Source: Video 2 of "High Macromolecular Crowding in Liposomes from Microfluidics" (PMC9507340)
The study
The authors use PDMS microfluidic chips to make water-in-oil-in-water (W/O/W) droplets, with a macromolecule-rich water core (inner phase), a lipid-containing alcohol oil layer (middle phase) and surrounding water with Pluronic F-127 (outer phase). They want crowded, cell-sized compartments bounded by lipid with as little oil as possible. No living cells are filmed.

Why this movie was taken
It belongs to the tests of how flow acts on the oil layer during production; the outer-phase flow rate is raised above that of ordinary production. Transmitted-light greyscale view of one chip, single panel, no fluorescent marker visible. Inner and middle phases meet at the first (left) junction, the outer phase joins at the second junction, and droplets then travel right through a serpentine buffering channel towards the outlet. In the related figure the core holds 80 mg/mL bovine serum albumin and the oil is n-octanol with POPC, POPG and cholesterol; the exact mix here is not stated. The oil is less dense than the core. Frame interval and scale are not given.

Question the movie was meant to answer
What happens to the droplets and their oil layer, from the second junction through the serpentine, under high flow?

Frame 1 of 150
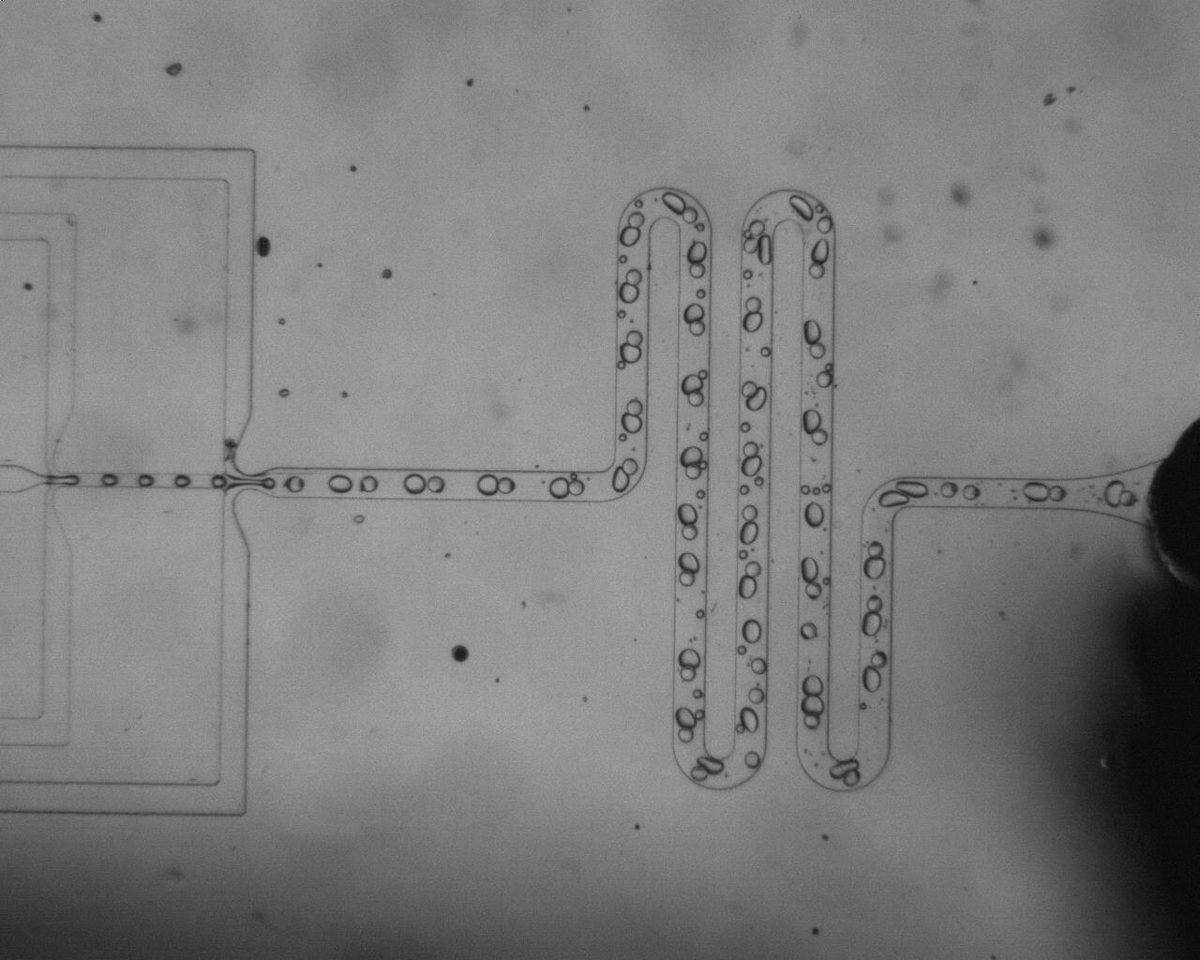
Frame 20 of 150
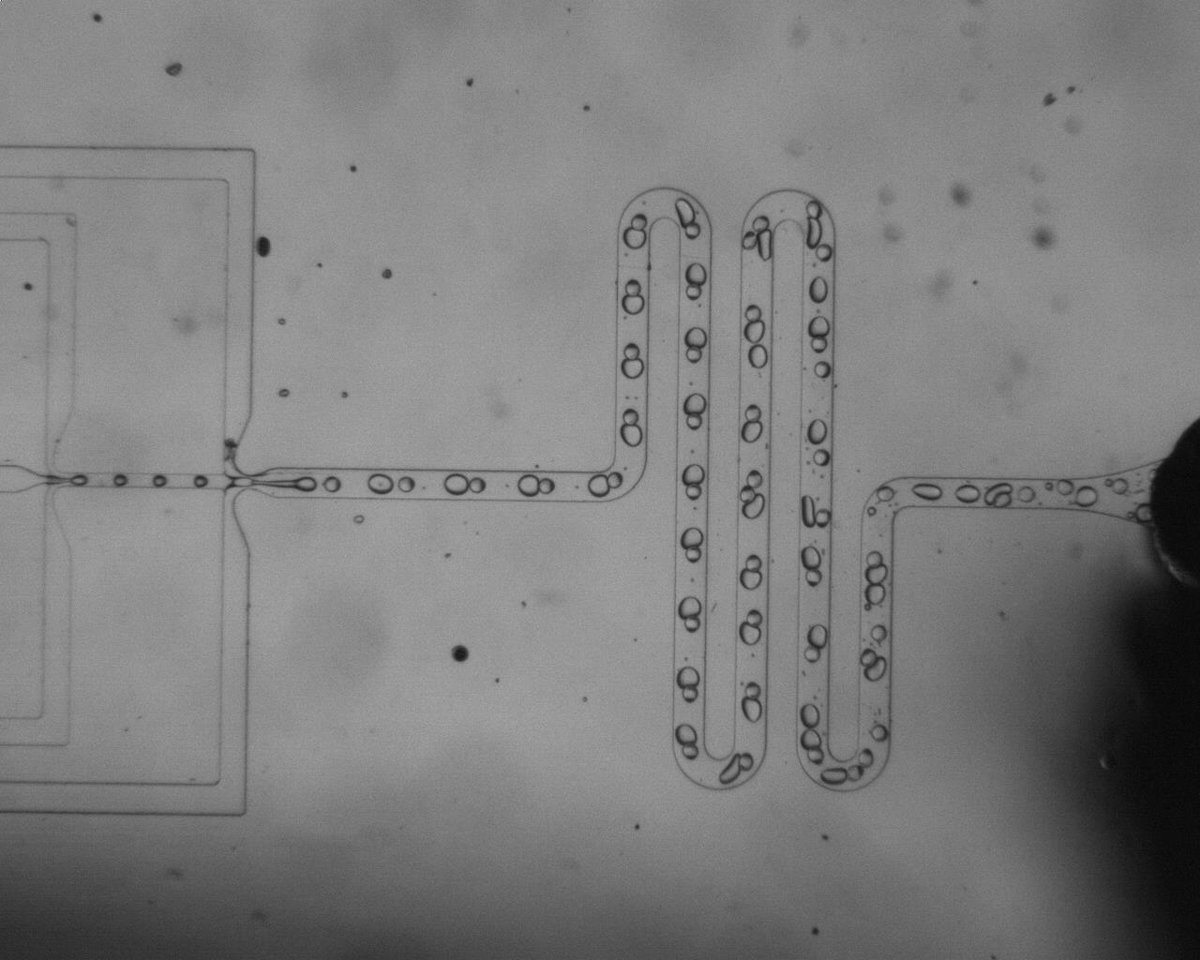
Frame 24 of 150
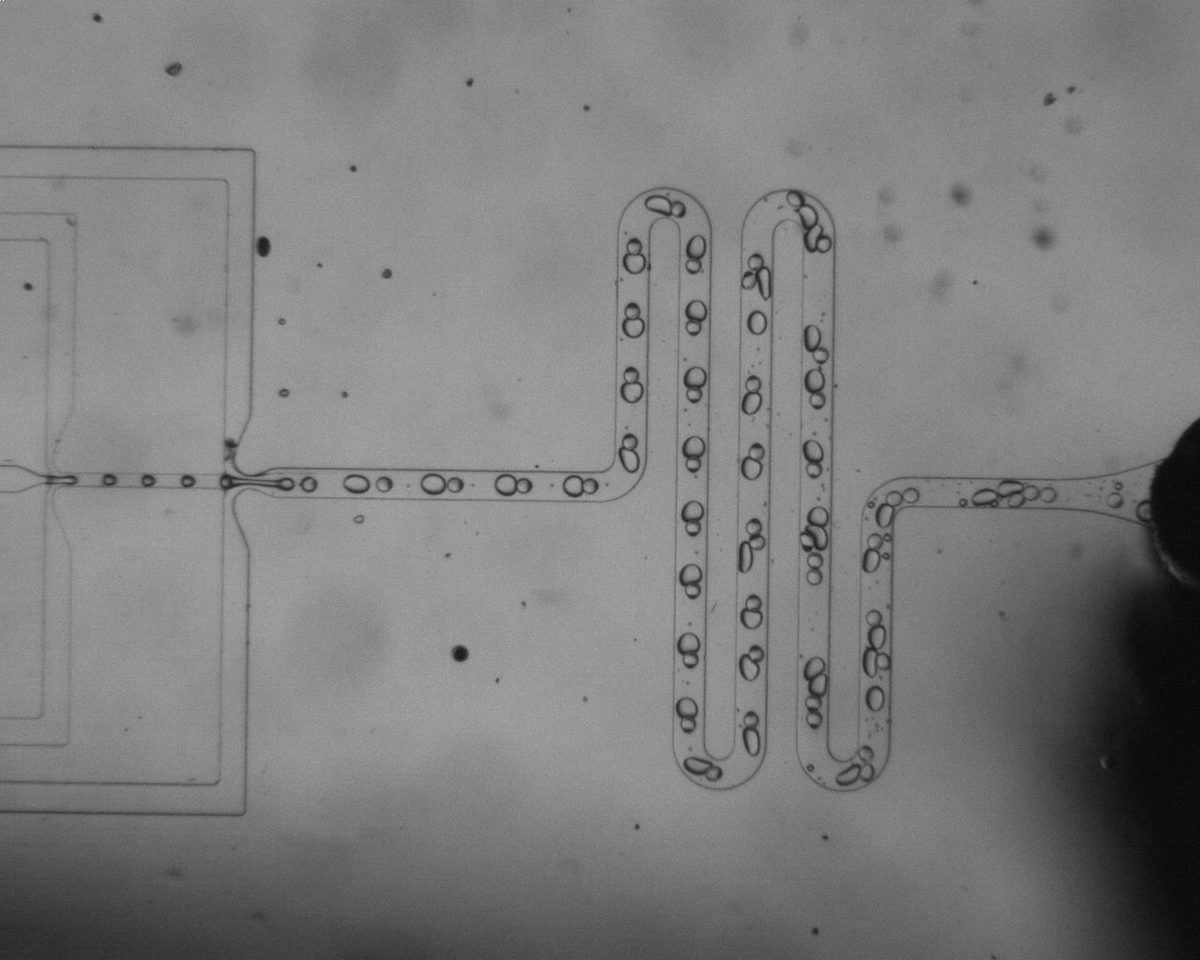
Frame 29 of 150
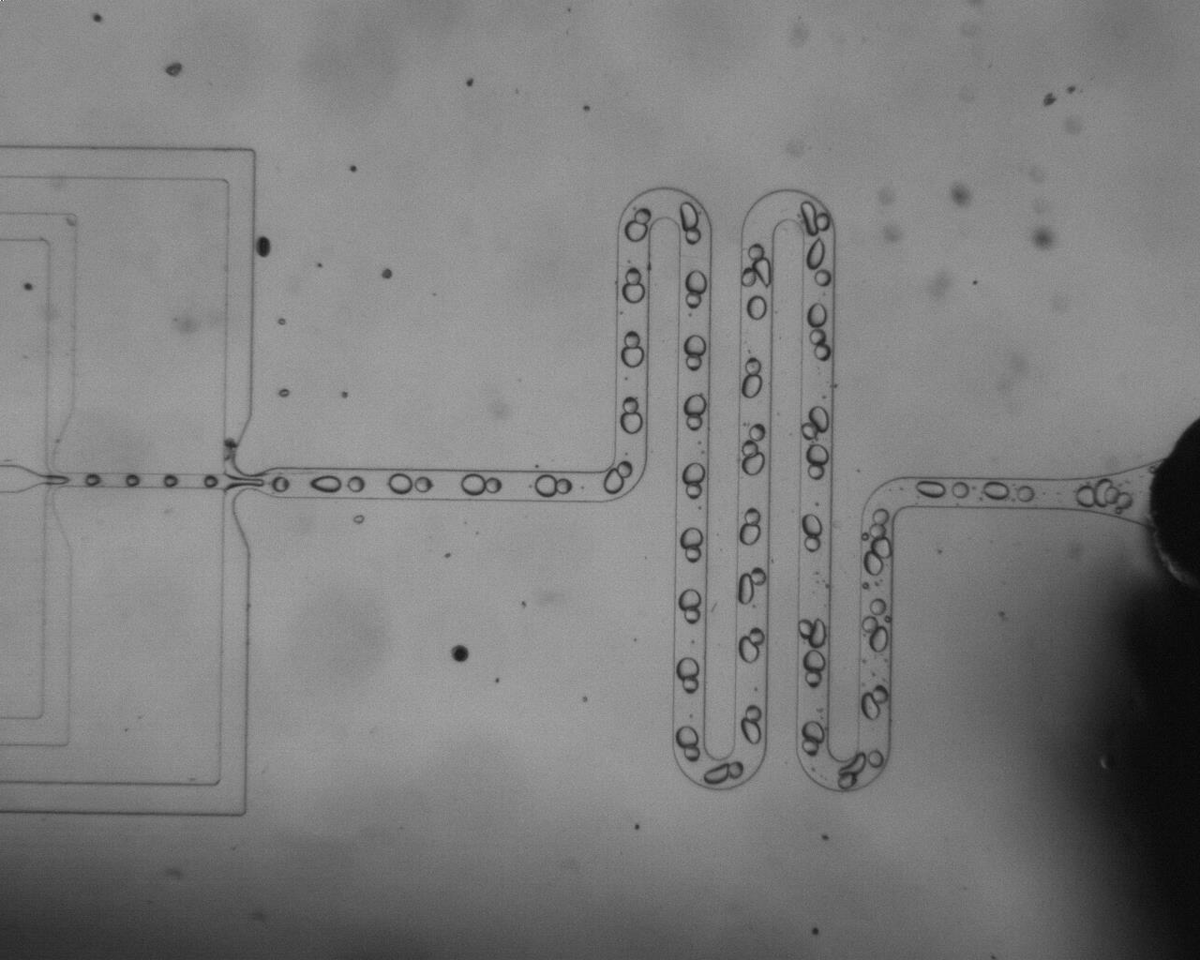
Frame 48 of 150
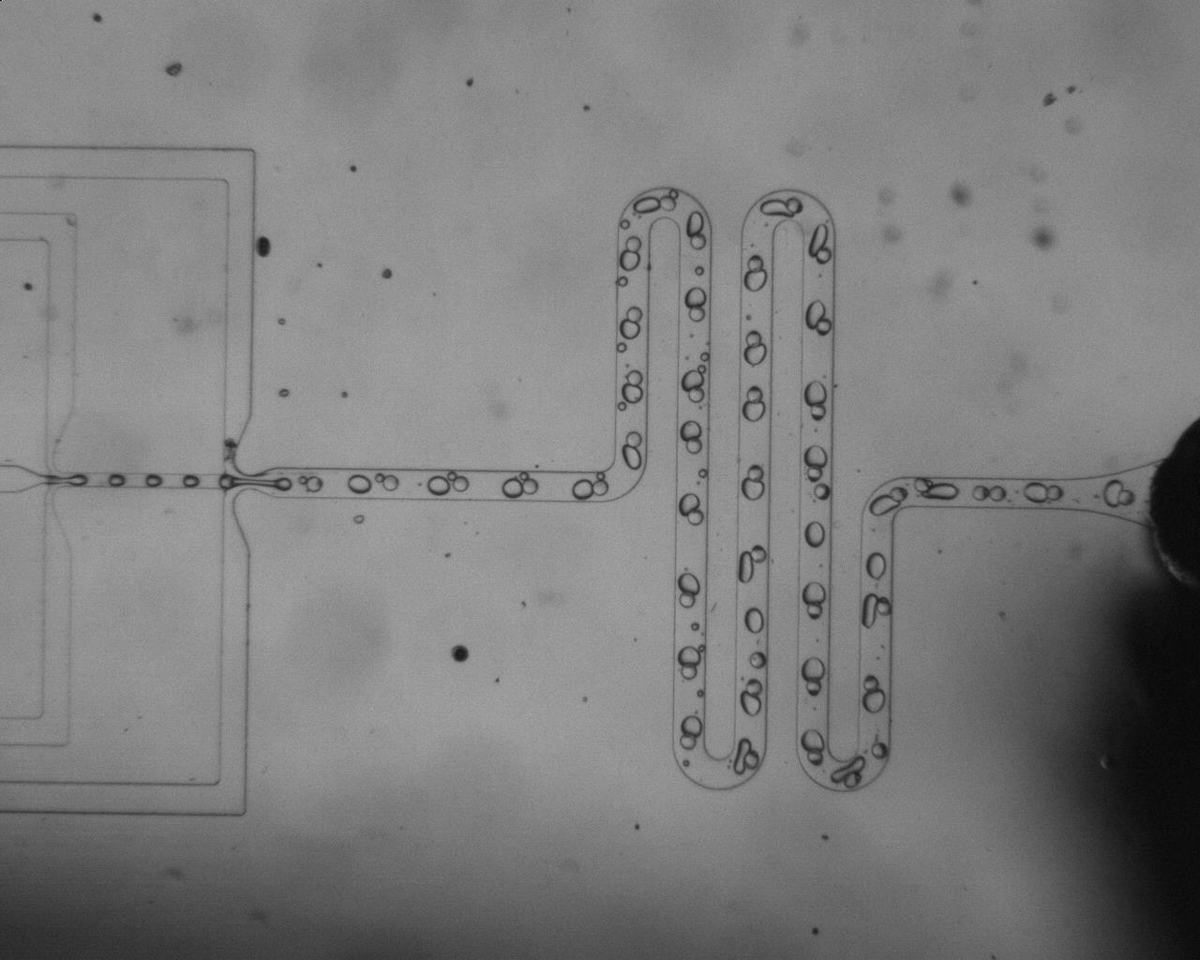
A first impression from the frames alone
Production oscillates between clean doublets and satellite shedding on a fixed beat that is already present in the cores upstream. Seen: 34 bouts in 150 frames, one every 4.3 frames and always four or five apart. The cores waiting between the junctions enlarge and close up in step with each bout, before the outer water reaches them. Inference: high outer flow may not be the primary cause of shedding. It may convert a small supply rhythm into a change of breakup mode. Established: stepper-driven syringe pumps can pulse flow (PMC7231304). Back-pressure from the loaded channel could also reach upstream. The frame interval is unknown, so the beat in frames could be a sampled version of a faster rhythm.

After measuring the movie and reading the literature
Oil-droplet shedding follows a steady supply beat
In one movie of a chip making artificial cells under fast flow, extra oil droplets appear in clockwork batches in step with a swing in the size of the water cores that is already visible upstream; what drives the swing was not tested.

The tests that would settle the cause, pressure in all three lines and a change of one pump or syringe at a time, could not be run. What follows is one movie's timing, with a cause inferred.

Under high outer flow each aqueous core leaves the second junction beside a separate large oil drop, and part of the time a small oil satellite sits between them. The first reader's rhythm is real. A classifier found 34 bout onsets after frame 1, with 33 of 33 intervals of four or five frames. It undercounts: at least eight frames whose example patches appear to show satellites are missing from its list. These sit beside called bouts, so the count stands but the edges do not. Independently of it, core area and pitch upstream repeat every 4.34 frames, far above shuffled data, with stable phase in 5 of 5 blocks.

Satellites go with large cores: 41 of 48 frames at 215 px2 or more were positive and 0 of 69 below 200 px2. Because some missed satellites fall at small-core phases, this is an association, not a threshold, and whether core swelling leads is unsettled. After the shared beat is removed little correlation remains (r 0.14).

Main oil drops shrink when cores swell, while downstream spacing changes by about 1%. Core gain and oil loss roughly predict the fall in upstream pitch. The oscillating quantity is best read as the inner:middle flow ratio. Harvard syringe pumps drove the lines and stepper pulsation is a known fault; the link is untested.

The first reader's inference needs narrowing. A signal upstream of the outer inlet does not clear the outer pump, since pressure travels ahead of fluid. Nor is high flow shown to be secondary: in Video 1 cores also beat, weakly (2.3%), without satellites in the 30 of 75 frames viewed, but beat amplitude and outer flow differ together.

Aliasing can change only the frequency. Batch estimates disagree (about 60-90 droplets), and the displacement test was only suggestive.

The paper mentions occasional satellites and the splitting of oil. Figure 6, which shows this experiment, has a broader in-flow core distribution but no time course; no rhythm was found in the text read or the supplement. Breakup regimes set by flow ratios are known. What is left as new is a clean example of satellites phase-locked to upstream core size.

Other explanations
1. Outer-pump pulses reaching upstream by pressure (0.2 as source). For: the outer flow is the line that was raised, the beat is about 4.5 times larger than in Video 1, and pressure arrives before outer water. Against: near-constant downstream pitch, though the blob centroid used there can be shifted by satellites.
2. Self-oscillation by back-pressure from the loaded serpentine (0.15). For: compliant PDMS and tubing; the serpentine holds a large part of one batch. Against: stable phase over about 35 cycles while the contents coalesce irregularly; weak rhythm in Video 1 without satellites. Not tested by changing serpentine length.
3. Each satellite event pushes back on the cores. Against: core size keeps varying through classifier-free phases (fold) and is set at the first junction. The satellite lag cannot be used against it, because of the edge bias.
4. Sampling artefact. Area, pitch and satellites are within-frame properties, so the modulation is real; the frequency may be aliased. Pattern displacement gives 1050 px per frame (dark fraction) or 1500 px (small objects), residual 1020 px at z 3.1 only; lag 2 and 3 residual peaks did not confirm it. Wavelength estimates disagree, roughly 4000-6500 px or 60-90 droplets. Aliasing is unresolved.
5. Optical flicker or focus. Against: pitch, a position measure, follows the beat.

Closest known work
Nearest opened: PMC7231304 (by keyword): unstable flow from stepper motors in syringe-pump systems. Same proposed source; no double emulsions or satellites in the passages read. It cites Zeng et al. 2014 on pump-induced pressure fluctuations (not opened).
PMC13623284 (by keyword): two-step double emulsions with breakup regimes set by flow ratios; static maps, no periodic switching in the passages read.
PMC13102286 (by keyword): octanol double-emulsion dewetting; names minor pump pulsations as an uncertainty; finds higher flow hinders dewetting.
PMC8228362 (by keyword): no pump-pulsation measurement in the passages read.
Abstract only: PMC9694789 (core-shell mismatch), PMC4735860 (octanol-assisted liposome assembly).
Left as new: satellite batches phase-locked to upstream core size, with opposite swings of core and oil drop, in one movie.

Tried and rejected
Sharp core-size threshold (0 of 69 below 200 px2): withdrawn, because apparent misses (frames 63, 67, 80) fall at small-core phases. Satellites lagging cores by 10 deg: withdrawn as evidence of order, same reason. Direct droplet tracking: droplets move many pitches per frame. Core phase gradient between junctions: 2.7 deg per core but R2 0.785 vs 0.783 without it, so no direction or wavelength. Residual cross-correlation: suggestive only. Shared pump line: main beats differ between movies (0.230 vs 0.359 cycles/frame); a minor component near 0.2485 occurs in both (main-movie upstream pitch 1.4%, R2 0.38; Video 1 downstream pitch 1.2%, R2 0.57), but frame rates are unknown and it may be coincidence. Residual link of satellites and core size after removing the beat: r 0.14. First oil-drop measure, n 32, replaced by watershed, n 125. Crops in checks missed the channel and were not used.

